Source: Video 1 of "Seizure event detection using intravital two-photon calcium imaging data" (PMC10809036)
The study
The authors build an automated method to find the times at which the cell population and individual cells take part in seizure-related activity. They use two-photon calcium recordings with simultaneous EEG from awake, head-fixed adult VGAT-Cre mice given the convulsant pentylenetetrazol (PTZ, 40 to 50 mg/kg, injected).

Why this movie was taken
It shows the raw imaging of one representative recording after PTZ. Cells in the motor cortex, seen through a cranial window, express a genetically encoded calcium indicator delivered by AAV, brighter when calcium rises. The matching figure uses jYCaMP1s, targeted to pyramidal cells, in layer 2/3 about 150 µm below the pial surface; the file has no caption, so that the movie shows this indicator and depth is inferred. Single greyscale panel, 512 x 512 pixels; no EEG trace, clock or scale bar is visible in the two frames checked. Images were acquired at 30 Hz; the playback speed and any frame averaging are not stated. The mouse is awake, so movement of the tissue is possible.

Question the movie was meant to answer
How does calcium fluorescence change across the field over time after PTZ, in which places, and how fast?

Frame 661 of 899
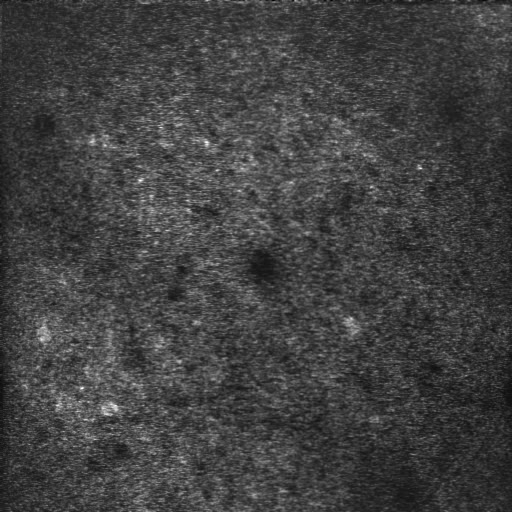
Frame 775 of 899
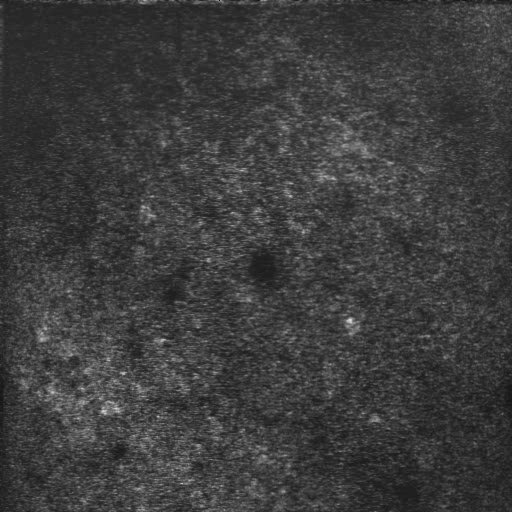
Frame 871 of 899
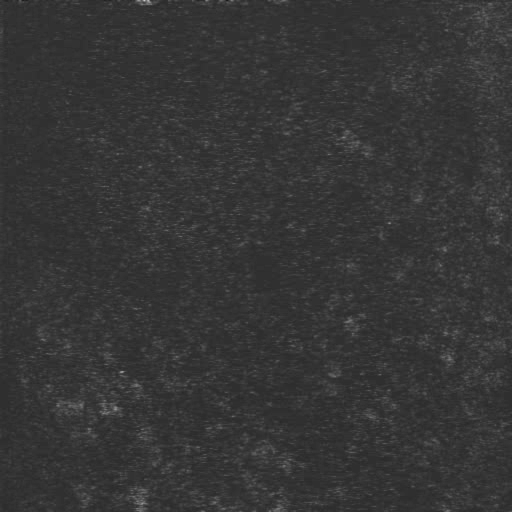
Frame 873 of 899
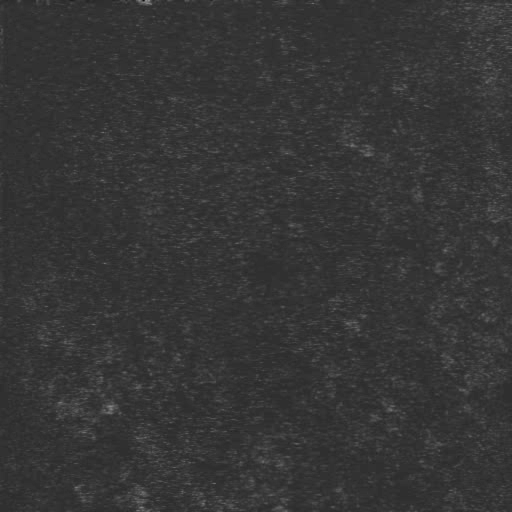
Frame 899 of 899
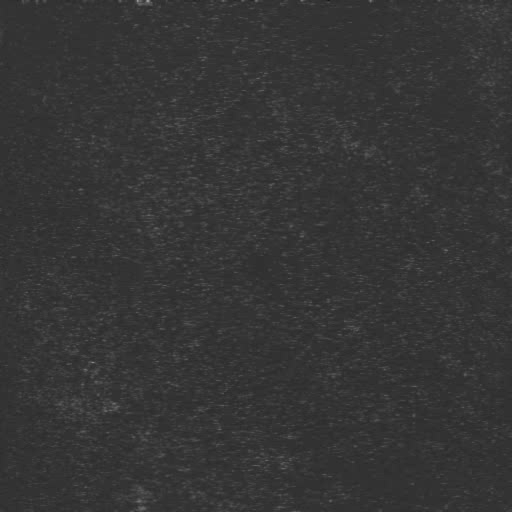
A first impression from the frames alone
Recovery from the plateau is an ordered sweep that does not retrace the wave. Seen: the outer part of the large bright region is dark by 775 and mostly quiet by 796. The lit area shrinks away from it at 822, leaving the far edge until about 847 to 871. The wave reached the cluster before that region, so local plateau length differs between places instead of being a fixed delay after the wave. Inference: recovery is set locally, perhaps by oxygen and blood supply, pump capacity or glial potassium clearance. A round dark spot, possibly a penetrating vessel, lies at the outer side of the region that recovers first, which makes a perfusion explanation worth testing.

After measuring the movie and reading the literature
Calcium recovery does not retrace the wave
After one seizure in one mouse, a calcium wave crossed a half-millimetre patch of cortex in about 5 seconds, and the tissue then stayed bright for roughly 37 to 57 seconds and went dark in a different, smoothly graded order, so that some places reached first were among the later ones to recover.

This rests on one seizure in one mouse, with no second movie, and the cause could not be tested. With that said, the first reader's main point holds: the tissue does not recover in the order in which the wave reached it.

After the PTZ seizure a bright terminal wave enters at lower left and reaches upper right about 5 s later at 81 um/s. The tissue stays bright for most of a minute. The upper-left part, reached at about frame 425, is half recovered after 37-40 s; the lower-left cluster, reached at 407, takes 54 s. Without any correction, 30 of 30 measurable upper-left tiles were reached after the cluster's median and recovered before it.

One artefact mattered. Dark pixels sink when others in the same rows brighten; the central vessel drops from 48 to 20. I therefore repeated the maps with a range of row corrections and compared left with right inside the same rows, which needs none. In the upper rows the left side becomes dimmer than the right at about frame 730, and later further down. Recovery runs towards the bottom and lower right, 92-119 degrees from the wave's direction.

Several results limit this. The uncorrected recovery map is no more planar than smooth random maps (16-24% match it; 1-1.5% after correction), so a travelling recovery front is not shown, only a graded order. The start of the fall is poorly ordered (R2 about 0.3), and 93 of 156 tiles have durations within 5 s of the median. The dim right and lower-right edges move with correction, so 'cluster, then far edge' is not secure.

Lateral drift is excluded and axial drift is unlikely but not fully excluded. The suggested vessel link failed its simple test: one dark spot lies in early tissue, others in average and latest tissue. Supply, pumping and potassium clearance remain guesses.

The source paper models wave onset only. I opened all five figures and the supplement; Fig. 1b plots a slightly slanted end of this plateau without comment. The nearest paper opened, PMC13607438, measures spreading depolarization after PTZ seizures with electrodes and notes that duration varies with tissue state. What is left as new is the recovery order within a half-millimetre patch, in one event.

It is a real but modest new case. Duration maps from the authors' other seizures, with a vessel dye, would decide whether the gradient is reproducible and what sets it.

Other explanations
(1) Any smooth random gradient looks this planar: not excluded uncorrected (16-24% of surrogates), unlikely with correction (1-1.5%). It limits 'front', not 'does not retrace'.
(2) Axial drift or swelling: about 0.1. Against: quadrant shifts at most 0.5 px, vessels in place, recovery fine structure at 815-840 matches the ictal phase (r 0.73-0.86), and upper-left resting pattern returns (pre vs end 0.68, 0.33 at 790-810). Limiting: in the other three quadrants pre vs end is lower (0.46-0.58), so a small z shift is not excluded.
(3) Row-offset display artefact: under 0.05 for the upper-left/cluster order; real for the right and lower-right edges.
(4) Expression or brightness: about 0.1. Times are normalised per tile, but amplitude does correlate with recovery time at -0.30 to -0.38; indicator saturation could hide the start of the fall.
(5) Fixed delay after the wave: rejected (correlation never positive).
(6) Nearest penetrating vessel (the first reader's idea): test came out against it. Of four dark round spots, tissue near one recovers early (705-765), near one average (801-811), near one last (852-857 corrected), and near the fourth at 845 uncorrected or 811 corrected. Distance to nearest spot: rho 0.15-0.25 raw, 0.01-0.29 after removing the plane. Vessel type and larger-scale perfusion untested.
(7) Repeat of seizure-invasion order: rho -0.49 (opposite) for frames 213-229, but +0.29 for frames 199-211; invasion planes fit poorly (R2 0.46, 0.08).

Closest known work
Nearest opened: PMC13607438 (passages). Same: PTZ seizures trigger cortical spreading depolarization 21-28 s after seizure onset, and duration is measured; it also cites reduced duration in an epileptic focus, so local variation in duration is known. Differs: rat, electrodes at separate regions. Left as new: the within-patch recovery order at 28 um tiles, differing from arrival order, in one seizure.
PMC10809036 (opened, source): same recording; arrival quantified, recovery only plotted.
PMC11782206 (opened at passages): awake-mouse calcium wave after injury with later depression and recovery, millimetre scale; no within-patch recovery direction in the passages read.
PMC7393358 (opened at passages): uneven propagation attributed to cytoarchitecture, vessels, excitability; not recovery.
PMC9410770 (opened at passages): slice model linking oxygen, pumping and spreading depolarization; a mechanism source.
PMC8047013 (opened at passages): potassium normalisation after spreading depolarization; spatial imaging named as future work.
PMC8044138 (opened at passages): spreading depression suppresses seizures; no recovery map in passages read.
PMC3882242 (abstract opening only): model with recovery rate shaping wave paths.
Ten searches, limited to openly licensed titles and abstracts.

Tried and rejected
Raw brightness at face value: rejected after row offset found; a trace set with a misplaced vessel reference is not relied on. Permutation null for planarity: too lenient, replaced by smooth surrogates, which weaken the uncorrected claim. Nearest-vessel explanation. Lateral drift. Seizure-invasion order. Planar order of soma-contrast peak: none (R2 0.02); soma switch-off only R2 0.32. Order at the start of the fall: weak (R2 0.29-0.38).

